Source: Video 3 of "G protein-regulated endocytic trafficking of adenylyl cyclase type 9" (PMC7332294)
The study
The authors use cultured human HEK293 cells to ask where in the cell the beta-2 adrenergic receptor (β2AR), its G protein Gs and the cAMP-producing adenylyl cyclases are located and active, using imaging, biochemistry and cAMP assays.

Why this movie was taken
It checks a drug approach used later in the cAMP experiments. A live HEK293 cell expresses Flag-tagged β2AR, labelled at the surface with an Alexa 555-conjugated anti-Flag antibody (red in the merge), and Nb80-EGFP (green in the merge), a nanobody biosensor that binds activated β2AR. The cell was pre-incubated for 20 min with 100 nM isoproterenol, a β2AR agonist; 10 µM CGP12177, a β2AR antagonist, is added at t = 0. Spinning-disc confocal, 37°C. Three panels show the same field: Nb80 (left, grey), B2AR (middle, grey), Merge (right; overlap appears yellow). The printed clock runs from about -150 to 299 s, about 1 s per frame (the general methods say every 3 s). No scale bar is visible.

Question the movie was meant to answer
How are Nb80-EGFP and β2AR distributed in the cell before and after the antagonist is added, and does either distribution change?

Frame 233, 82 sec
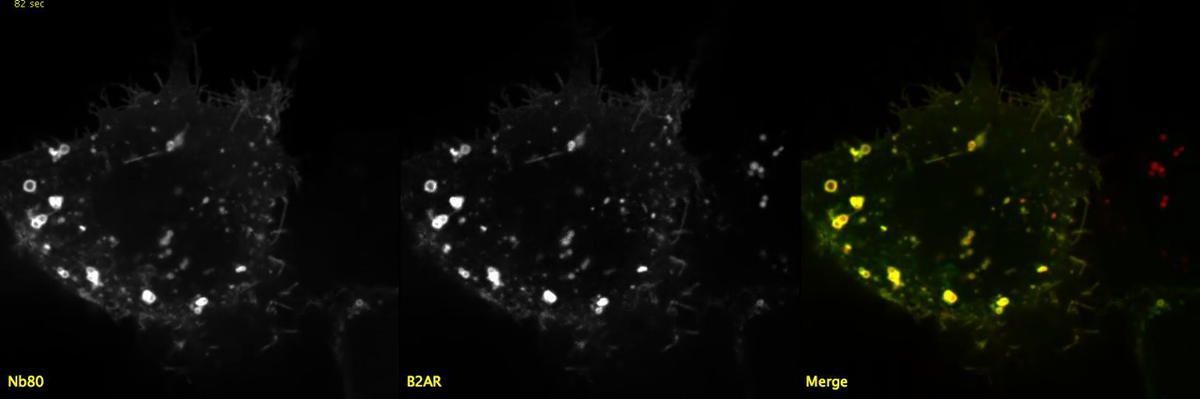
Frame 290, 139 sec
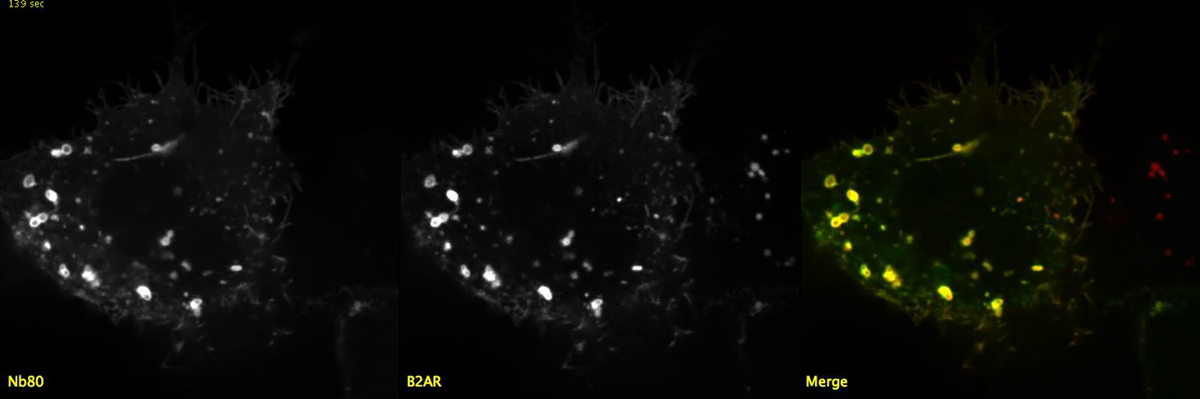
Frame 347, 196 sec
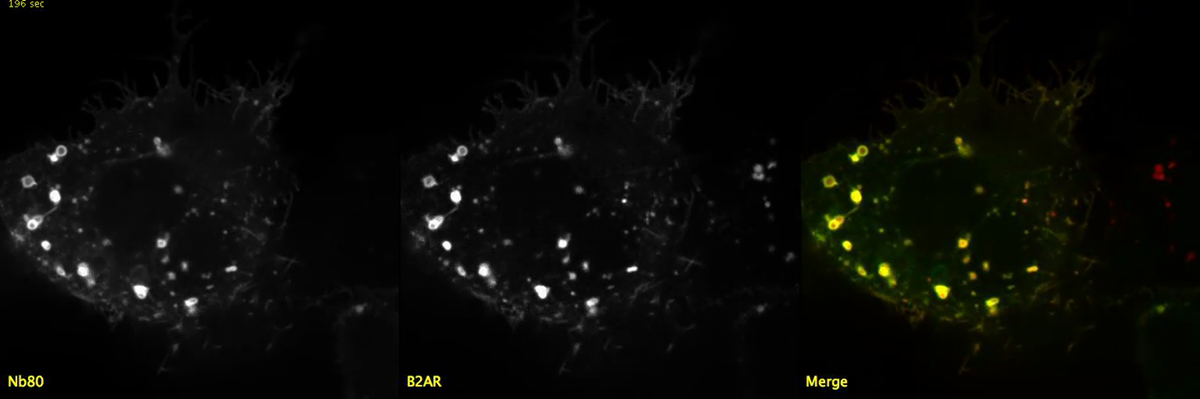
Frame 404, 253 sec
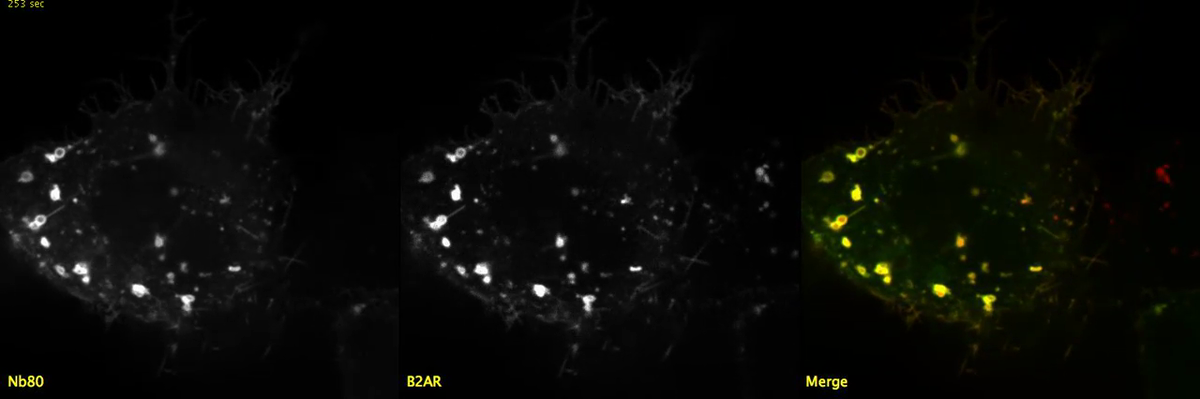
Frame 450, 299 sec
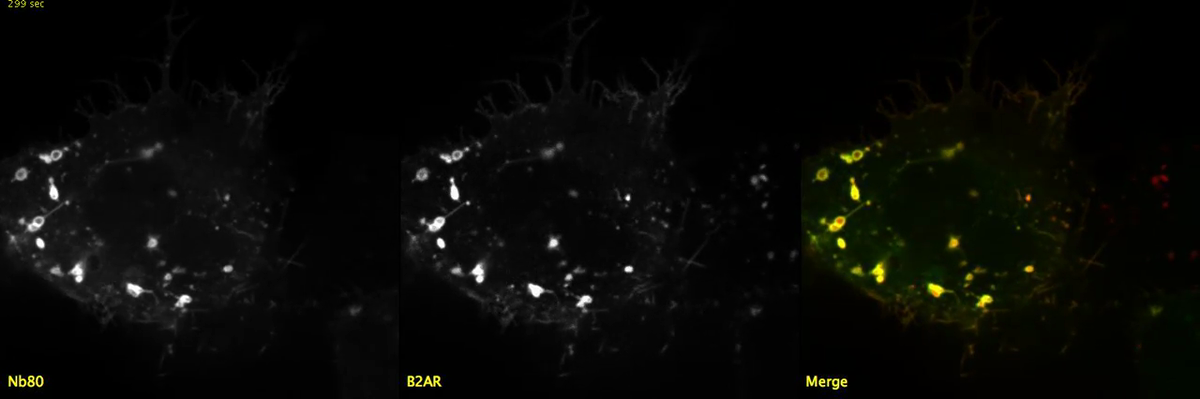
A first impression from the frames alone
CGP12177 separates two pools of active β2AR: the surface loses Nb80 while most endosomes keep it. Seen: in the merge, protrusions shift steadily toward receptor signal after about 50-60 s, while most endosome rings keep both markers to 299 s. The notes put the surface loss at roughly 40-45% of Nb80 relative to receptor, against a few percent on endosomes, with diffuse Nb80 rising over the probable nucleus. Both pools share the same illumination, so bleaching alone does not explain the split. Known: CGP12177 is hydrophilic and crosses membranes poorly. Inferred: endosomal receptor is still bound to agonist because the drug has not reached the lumen.

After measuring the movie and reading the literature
Blocker silences surface receptors, spares those inside
In one filmed cell, a receptor blocker thought not to cross membranes made the marker of active receptors fade at the cell's edge from about 50 seconds on, while most internal compartments kept it for five minutes, just as the authors say.

What cannot be tested comes first: there is no vehicle movie, no second CGP12177 movie and no measure of drug inside endosomes. The cause is therefore inferred, and everything below concerns one cell.

Nb80-EGFP binds β2AR only when the receptor is active, so its ratio to labelled receptor reports receptor activity. After CGP12177, the surface ratio is flat from 12 to 45 s and then bends down at 48 s (42-54 s), ending 42% lower, while surface receptor changes little. The fall is seen in 32 of 32 surface tiles. Allowing for a clipped black level leaves a loss of 29-36%. Of 14 compartments followed to the end, 13 stay within -12% to +9%; the exception sits at the right cell margin and may be surface. Seventeen of 31 tracks were lost, but untracked populations agree: left rings lose 1%, other vesicles 10-12%, unsaturated pixels only.

Some measurements go against a clean split. The ratio was already falling before drug, in 27 of 34 surface tiles and in 15 of 15 compartments, so bleaching is real. It does not explain why the surface then bends down while endosomes do not. The diffuse Nb80 rise over the nucleus is only about one grey level.

The useful contrast is Video 2. With membrane-permeant alprenolol, pooled spots fall from 0.86 to 0.48 and the rim from 0.89 to 0.54, while diffuse nuclear Nb80 rises by half. Endosomal Nb80 can thus be released in this assay. Individual objects there could not be tracked to the end.

The best explanation is the ordinary one: CGP12177 blocks surface receptor and is kept out of the endosome lumen for these five minutes. The source paper states exactly this, that CGP "reversed Nb80-GFP recruitment only at the plasma membrane but not endosomes (Figure 6B, Video 3)", and credits the approach to earlier work, including Irannejad 2013, which I could not open.

One small unplotted detail is left: 15 of 18 tracked compartments rise by a median 6.8% at 100-150 s, as if freed Nb80 rebinds to active endosomal receptor. The gain has vanished by the end, and focus, dye loss and the missing vehicle control keep it tentative. The finding itself is the paper's own conclusion, so I score it low.

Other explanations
1. Bleaching or display scaling as the whole cause, about 5%. For: Nb80 falls before drug in both pools. Against: sharp bend at 48 s, opposite endosomal change, -29% even with an 8-level offset. No vehicle movie to exclude it directly.

2. Refocusing or shape change, about 4%. For: focal jumps just before t = 0 and at 24 s. Against: stable ratio 12-45 s, then a fall on three margins and in 32 of 32 tiles.

3. Drug reaches endosomes but acts more slowly there, about 5%. For: dim and mid vesicles end 10-12% lower. Against: alprenolol acts on pooled spots and rim over a similar period.

4. Saturation or tracking survival hides endosomal loss, about 3%. For: 17 of 31 tracks were lost. Against: untracked, unsaturated populations also keep the ratio.

5. Residual surface Nb80 reflects partial agonism of CGP12177: concerns only the incomplete loss, untested.

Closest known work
PMC7332294 (source, opened): nearest; same movie, statement and explanation. Left as new: only the measured time course and the small transient endosomal gain.

PMC9559200 (opened, passages): review reporting Nb80-GFP at plasma membrane and then endosomes, citing Irannejad 2013; no antagonist split in passages read.

PMC6726460 (opened, passages): impermeant sotalol spares and permeant metoprolol blocks Golgi β-receptor signalling; same logic, different compartment and readout.

PMC13031922 (opened, passages): alprenolol reverses Gs redistribution; no impermeant antagonist found.

PMC9098220 (opened, passages): impermeant dopamine and Golgi D1 receptors; related logic only.

Irannejad 2013 (PMC3835555, not in the open collection): credited by the source for the biosensor and the approach; not read.

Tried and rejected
Two scripts returned nothing; lighter versions ran. Comparison across t = 0 rejected (refocusing). The first nuclear box exaggerated the diffuse rise (11.3 to 15); a cleaner box gives 9.0 to 10.1. Black-level clipping insufficient. Saturation rejected. Object tracking in Video 2 failed to reach the end (0 of 30), so only pooled spots are used there. Seven searches found nothing closer in the open collection than the source.

